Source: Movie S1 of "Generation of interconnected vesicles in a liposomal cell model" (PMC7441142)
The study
The authors use artificial lipid vesicles, not cells. Each giant unilamellar vesicle (GUV) is joined to a multilamellar vesicle (MLV), an onion-like stack of membranes continuous with the GUV membrane. The standard lipids are soybean polar extract with 20% DOPS, giving a negatively charged membrane. The pairs sit on glass in HEPES buffer. A glass micropipette delivers calcium solution locally, and the authors study the membrane's response.

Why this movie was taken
It follows one GUV–MLV pair during injection, with the tip in direct contact with the GUV. The standard pipette solution is 5 mM CaCl2 in HEPES, with Alexa-488 to show the injected fluid. Single-panel fluorescence microscopy, 100× objective; the grey scale appears inverted (dark = bright signal). The dark round body at left is presumably the MLV and the paler, larger outline the GUV; neither is labelled. The membrane dye, if any, and this movie's exact solution are not stated. Printed clock 00:00 to 02:39, apparently min:s. Scale bar 5 µm.

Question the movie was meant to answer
What happens to the GUV and its attached MLV over time during calcium injection, and do their sizes, shapes or contents change?

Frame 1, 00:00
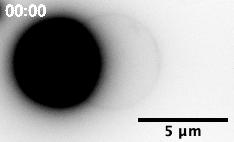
The pair is a protein-free model of a cell membrane: a giant unilamellar vesicle (GUV), one bilayer around a buffer-filled lumen, joined to a multilamellar vesicle (MLV), whose stacked bilayers are continuous with it and can act as a lipid reservoir. In such connected membranes, lipid generally flows toward higher tension, so the MLV can feed a stretched GUV or take up slack. The DOPS headgroups carry negative charge. Calcium binds and bridges them, which in other anionic membranes tightens lipid packing, raises tension and promotes adhesion between bilayers. Local calcium injection therefore tests whether the outer leaflet's response bends the GUV membrane, shifts lipid between the two bodies, or changes what the GUV holds.

At the start the pair looks intact and at rest. The presumed MLV is a compact sphere about 5 µm across, its signal saturated as expected if many dyed bilayers are stacked, so its inner layers cannot be read. The GUV shows only a thin, smooth, rounded contour of roughly similar size, partly overlapped by the MLV, consistent with a single membrane without visible buds or tubes. Its slightly stronger signal near the MLV is probably out-of-focus glare rather than lumen contents. No calcium effect is evident yet, and neither the pipette nor the connecting neck can be identified.

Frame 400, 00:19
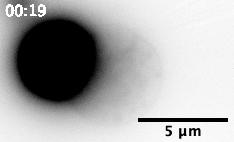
The pipette tip meets the GUV at about 00:04, and within a second the GUV takes material inward and the MLV starts to lose dyed membrane. The probable tip dents the near wall and pushes the whole GUV about 0.7 µm away from itself, while the MLV stays put; near and far walls move together, so the GUV pivots about its attachment as a closed body. A band of signal grows inward from the dent toward the MLV, and by 19 s it has spread through the lumen as a grainy haze that fills the MLV side first and the far side last.

The likeliest process is invagination: calcium bound to DOPS in the outer leaflet, plus the push of tip and fluid, folds membrane into tubes or small vesicles too crowded to resolve. In simulations calcium prefers concave bilayer faces (PMC10226117), which the outer leaflet becomes inside an inward tube. The MLV's saturated outline holds near 4.9 µm until contact, then narrows to about 4.4 µm. Bleaching would have begun at once, so that onset favours lipid leaving through the junction. Injected fluorescent fluid could also add to the haze.

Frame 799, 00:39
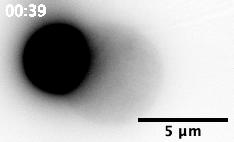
The GUV keeps filling while the MLV keeps losing dyed membrane, which strengthens the case for lipid moving from one to the other. The MLV's saturated outline narrows steadily from about 4.4 to 3.8 µm, and the glow around its free side falls by about 40% at every distance. A smaller stack or simply a dimmer one could both look like this, so the volume lost cannot be read from the outline. The GUV's far edge hardly moves, so it is not growing enough to accommodate much lipid. Incoming bilayer is more likely folded inward as tubes or small vesicles, and a stack could supply far more membrane than the GUV's own surface.

The earlier band and grain fade into an almost even signal that ends at the GUV contour, so the material appears confined inside. Structures too small, crowded or mobile to resolve would look like this, though individual tubes are not visible. Injected dye entering the lumen could also give an even signal, but would not by itself explain the dimming MLV. Glare from the MLV still contributes near the junction.

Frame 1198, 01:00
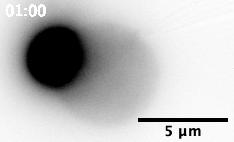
The MLV is still losing dyed membrane and the GUV still holds its extra material, so the transfer looks like a sustained flow rather than a brief response to contact. The MLV's saturated outline narrows from about 3.8 to 3.2 µm without a visible jump, nearly the same rate as before, while the glow on its free side falls by about 30%, less than in the previous 20 seconds. That would fit flow slowing as the store empties, although bleaching adds to the dimming and the stack's true edge is hidden by saturation.

The GUV stays closed and similar in size, at about 5.6 µm, but its far wall drifts some 0.2 µm toward the MLV, as if the GUV settles closer to the emptying body. Its signal becomes slightly stronger and more even toward the far wall, consistent with small invaginated membranes dispersing through the lumen, but none is resolved. The wall stays flattened where the probable pipette meets it, so contact continues and tip pressure may contribute along with calcium. No fluorescent plume is visible outside; injected dye trapped inside remains possible.

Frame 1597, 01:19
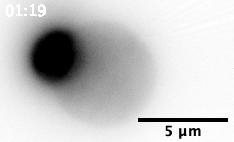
The MLV goes on losing dyed membrane while the GUV's filling reaches its peak. The MLV's saturated outline narrows from about 3.2 to 2.3 µm, faster than before and most on the side facing the GUV. A fainter, unsaturated contour of the same body narrows at the earlier rate, from about 3.7 to 3.05 µm, so the quickening probably reflects the stack's softening rim dropping below saturation rather than faster flow. The glow on the free side falls by about a third, as expected if membrane keeps leaving at a steady fractional rate, with some bleaching.

The GUV stays closed and nearly unchanged in size. Its even interior signal levels off at about 01:08 and then falls by a few per cent. Any lipid still arriving is therefore roughly balanced by bleaching and by fading glare from the MLV, and storage as unresolved internal membrane cannot be confirmed from brightness alone. The wall by the probable pipette looks rounder, perhaps from lighter contact or some fluid filling.

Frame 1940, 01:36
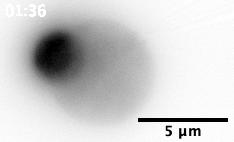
The MLV now drops below saturation, first on the side facing the GUV, so its loss of dyed membrane becomes directly visible. By 01:34–01:36 the densest part is a crescent along the side away from the GUV, with a soft shoulder toward it, while the outer edge has retreated by only 0.2–0.3 µm. Layers draining toward the junction could leave fewer bilayers on that side. A stack lying tilted or out of the focal plane would look the same, and the MLV's facing edge is indeed blurred while the GUV outline stays as crisp as before. Uniform bleaching alone should dim the body evenly.

The GUV remains closed, similar in size and evenly filled, but its signal falls by several per cent. Incoming membrane is therefore not evident in this interval; bleaching or reduced glare from the MLV could be hiding it, or transfer may have slowed.

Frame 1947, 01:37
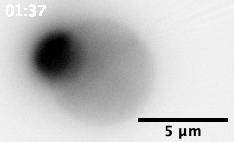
The pair shows no clear structural response in this second. The GUV stays closed with the same outline, and the MLV keeps its place and its asymmetry, with the densest membrane still on the side away from the GUV. The GUV, the MLV and the surrounding buffer all gain the same amount of signal at once, with no plume or gradient spreading from the probable pipette, which stays at the GUV wall. A longer exposure would have raised the bright bodies far more than the buffer, so this is an even background added over the whole field: stray light, a shift in display level, or less likely dye spread uniformly through the buffer. It is not new lipid arriving.

The MLV's saturated core enlarges again during this step only because the added background pushes its rim back over the limit; a stack of bilayers could not rebuild itself that fast.

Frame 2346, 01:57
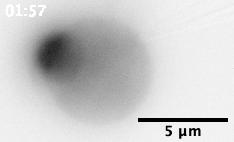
The MLV keeps losing dyed membrane, and the loss can now be read as falling signal rather than a shrinking saturated outline. Its signal declines steadily without a jump, and by about 01:45 almost none of it is saturated. What remains is a dense crescent on the side away from the GUV, fading gradually toward the junction. The outer edge retreats by only 0.2–0.3 µm. The stack may be thinning toward the unseen neck, but its soft facing edge beside a still crisp GUV outline also suggests that the MLV's middle lies outside the focal plane, so the crescent is weak evidence for uneven draining.

The GUV stays closed and keeps its size, with its far wall drifting slightly toward the MLV. It dims by only about 5% while the brightest part of the MLV loses more than twice that. If both bodies carry the same dye, bleaching alone should dim them in similar proportion, so the contrast favours lipid leaving the MLV, though defocus could exaggerate it. The GUV does not visibly gain signal; arriving lipid may be offset by bleaching and fading glare. If the lumen instead holds injected dye, this comparison fails. Tubes or vesicles inside remain unresolved.

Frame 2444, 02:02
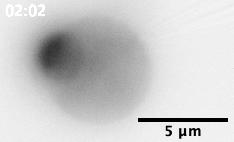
The MLV continues to lose signal gradually, with no sudden release. Over these five seconds its dense crescent, on the side away from the GUV, fades slightly but stays in place. As the contrast between the two sides falls, the paler side facing the GUV looks more like part of one rounded body, about 2.5–3 µm across. The MLV therefore keeps a closed outer shape; whether the paler side holds fewer bilayers or is simply out of focus cannot be told here. Lipid draining into the GUV through the unseen neck, bleaching and a small focus change could each produce so modest a fading.

The GUV stays closed, with nearly the same size and interior signal, so no new uptake is evident. The probable tip remains beside the slightly flattened GUV wall, so contact and delivery may be continuing, but the membrane shows no further response such as a tube, bud or rupture.

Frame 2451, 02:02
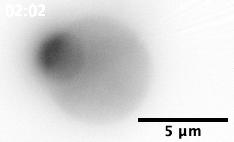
The GUV–MLV pair stays closed and structurally unchanged, and the probable tip stays at the GUV wall. Within this second the GUV, the MLV and the buffer lose nearly the same amount of signal, which reverses the even background added at 01:37. The pipette's shaft lines seem to start farther from the GUV, but they regain the look they had before 01:37, and the faint spot at the tip keeps its place beside the wall. The change is therefore most likely in background light or display level. The movie does not show that the pipette was withdrawn or that delivery ended.

The GUV stands out from the buffer about as clearly as before, so it has not visibly leaked its contents, and its size is the same. The MLV keeps its lopsided crescent; its apparent fading is mostly the lost background and is not evidence of more lipid transfer.

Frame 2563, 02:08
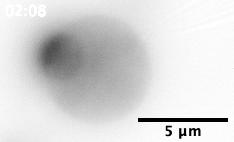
The MLV keeps losing signal slowly, while the GUV holds its closed shape and its contents. Over these six seconds the dense crescent, on the side away from the GUV, fades and narrows slightly without a jump. The paler part facing the GUV now differs little from the GUV interior. The GUV's own signal falls by only about 3%, roughly half the MLV's fractional loss, so the MLV's fading is not just overall dimming, unlike the step at 02:02. It could mean a few more bilayers draining through the unseen neck, but the MLV's edge is softening too, so a slow drift of focus away from its middle would do as well.

The probable tip stays beside the GUV wall, so calcium may still be reaching the membrane and any continuing flow need not outlast tip contact. The GUV neither leaks nor swells, so whatever gives its interior signal is stably held while the tip is there.

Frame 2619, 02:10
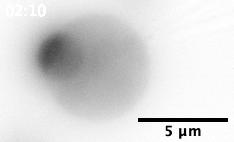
The MLV is still a compact, evenly dense, closed body, and the pair ends this interval essentially as it began. For about a second the MLV sharpens into a full, slightly oval disc about 2.4 × 2.8 µm across, while the GUV outline shrinks and fades; for a moment both blur. Both then return to their earlier appearance. Membrane could hardly refill the stack and drain it again so quickly. The reciprocal change, with another object appearing at the field edge, instead fits a focus sweep: the MLV's midplane lies at a different height from the GUV's.

This settles the crescent: it is mostly an off-centre or defocused view of an evenly filled MLV, and focus drift may explain much of its recent fading.

The sharp disc is still much smaller than the roughly 5 µm saturated outline at the start. That is consistent with real net shrinkage, probably by lipid transfer, although early glare may have widened the outline and makes the amount uncertain. The GUV's reversible fading is not leakage.

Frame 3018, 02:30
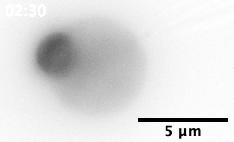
The MLV persists as a compact, evenly dense body, and any lipid transfer to the GUV now looks slow or nearly finished. By 02:14 the focus has settled near the MLV's midplane, which restores the full oval disc. From then on the MLV can be compared with itself: it narrows only slightly, from about 2.1 × 2.6 to 1.9 × 2.45 µm, while its signal fades gradually by about 12–14% across the disc. The GUV fades too, by somewhat less. Most of this fits bleaching of a shared dye, but the MLV's slightly greater fading and narrowing leave room for a small continuing loss of bilayers.

The MLV's side facing the GUV is flattened, perhaps where the two membranes press together or adhere; the neck remains unseen. The GUV stays closed and filled, and its slightly smaller, softer outline is probably due to the new focal plane. The probable tip shows as a distinct spot right beside the GUV wall throughout, so the GUV is still held against it and neither body returns to its starting state.

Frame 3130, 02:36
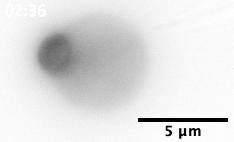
The tip holds the GUV in place until the last moment of this interval, when the pipette starts to leave and the GUV begins to move back the way it was once pushed. For about five seconds the tip spot stays beside the wall and neither body moves. At 02:36 the spot slips away from its place, and the GUV moves by roughly 0.2 µm in the same direction while the MLV moves much less. The GUV's flank beside the MLV straightens, giving a mild teardrop shape, as expected of a closed membrane pinned at the MLV. At first contact the same tip had pushed the GUV away, so relief of that push is the simplest reading; a brief tug by membrane sticking to the tip would look similar, and no tether is visible.

The MLV stays about 1.9 µm across and fades slightly during this late step, so fresh lipid transfer cannot be separated from focus or bleaching. The GUV remains closed and keeps its interior signal, showing no rupture or leakage.

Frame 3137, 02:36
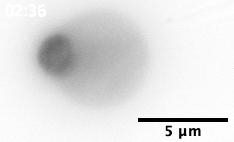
The GUV follows the withdrawing pipette a little further while the MLV barely moves, so the push that held it aside is being released. Within this second, the near and far GUV walls shift together by about 0.15 µm, so the GUV moves as a closed body pivoting about its attachment without clearly stretching. Because the MLV hardly follows, stage drift is unlikely.

The probable tip, visible as a faint spot, retreats by about 0.8 µm, several times farther than the GUV. Its separation from the GUV wall therefore widens, which argues against broad adhesion. Elastic return of a GUV no longer pressed by the tip would give this motion. Fluid dragged by the tip or an unseen thin tether could add to it.

The GUV's interior signal stays even, showing no leakage. The MLV keeps nearly the same size and density, so this shift draws no detectable lipid from it.

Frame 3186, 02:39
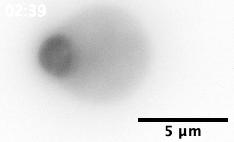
The GUV swings slightly further, then settles, still joined to an almost stationary MLV, once the pipette has gone. Its near and far walls move together by roughly 0.15 µm, mostly before 02:38, so the closed vesicle pivots about its attachment without clearly stretching. The probable tip's lines and spot leave the view by about 02:37, yet the GUV stays in its new position. A tether or fluid drag would have let it fall back once the pull ended; a GUV relaxing from the push it received at 00:04 would stay. In all it moves back by about 0.3–0.5 µm since 02:36, a good part of the 0.7 µm by which it was first displaced. The wall where the tip pressed is rounded again.

The MLV stays about 1.9 × 2.3 µm, with little change in density, so no further lipid transfer is detectable. The movie ends two to three seconds after release with a dimmer MLV, smaller in outline, and a closed GUV that keeps its interior signal. Transfer of MLV lipid into inward-folded GUV membrane remains the likeliest explanation, but trapped injected dye, bleaching and focus changes leave its amount uncertain.

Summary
In this protein-free system, a single-bilayer GUV is joined to an MLV that can act as a lipid reservoir. Calcium binding to DOPS can tighten and bend the outer leaflet, and tension can draw lipid across the junction. At 00:00 the GUV was a faint, smooth contour beside a saturated MLV about 5 µm across. At about 00:04 the probable tip dented the GUV and pushed it about 0.7 µm aside, and a band of signal ran inward. By 00:19 this had become a grainy haze, and by 00:39 a nearly even filling, which peaked near 01:08. The MLV's saturated outline was steady until contact and then narrowed to about 2.3 µm by 01:19, partly because it dimmed below saturation. The crescent seen from about 01:36 was largely a focus effect, as the sweep around 02:09 showed. Even background steps at 01:37 and 02:02 were not responses of the membrane. The tip stayed at the wall until 02:36; when it left, the GUV moved partly back and stayed closed and filled. The likeliest account is transfer of MLV lipid into unresolved, inward-folded GUV membrane, but this was not seen directly.

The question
The movie answers partly. The MLV clearly loses dyed membrane from the moment of contact: the glow around it falls to about one-seventh between 00:10 and 01:36, while the GUV interior does not dim below its 00:10 level. Its true size is hidden by saturation until about 02:08, when it is about 2.4 × 2.8 µm; it ends near 1.9 × 2.3 µm. The GUV changes contents more than size. Its diameter is about 5.5 µm at the start and 5.6–5.8 µm up to 02:08, so any growth is modest, and its far wall drifts toward the MLV. Its interior signal rises mainly between 00:04 and 00:45, then declines slowly. Its shape changes mildly, with an early dent, local flattening and two displacements, without visible rupture. The movie does not show whether the contents are tubes, vesicles or injected dye, or whether calcium rather than tip pressure caused the change.

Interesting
1. The MLV loses most of its dyed membrane without matching GUV growth. The timing, flat for four seconds and then falling at tip contact, argues against bleaching alone. Lost bilayers may be stored as dense internal tubes or vesicles; other vesicles do store much membrane as nanotubes in the lumen (PMC8564416). The mismatch is fairly secure, its explanation only moderately so. Separate membrane and lumen dyes, fast confocal stacks and a contact control without calcium could give a lipid budget.

2. The GUV keeps its interior signal for more than two minutes under the tip and through its release, but the movie ends only two to three seconds later. Internal membrane may be stable, perhaps held by calcium bridging DOPS, or dye may simply be trapped. Whether it lasts without the tip is not tested. Longer recording after withdrawal, a calcium chelator, or bleaching a spot inside the GUV and timing its recovery could separate these.

3. The GUV moves aside when the tip arrives and partly back when it leaves, while the MLV stays almost still. This fits a closed vesicle pinned at the MLV and pressed aside by the tip, rather than one pulled by a tether. Confidence is moderate, because fluid drag or adhesion could add to the return. Repeated approach and withdrawal at different speeds, with and without calcium, could test it.

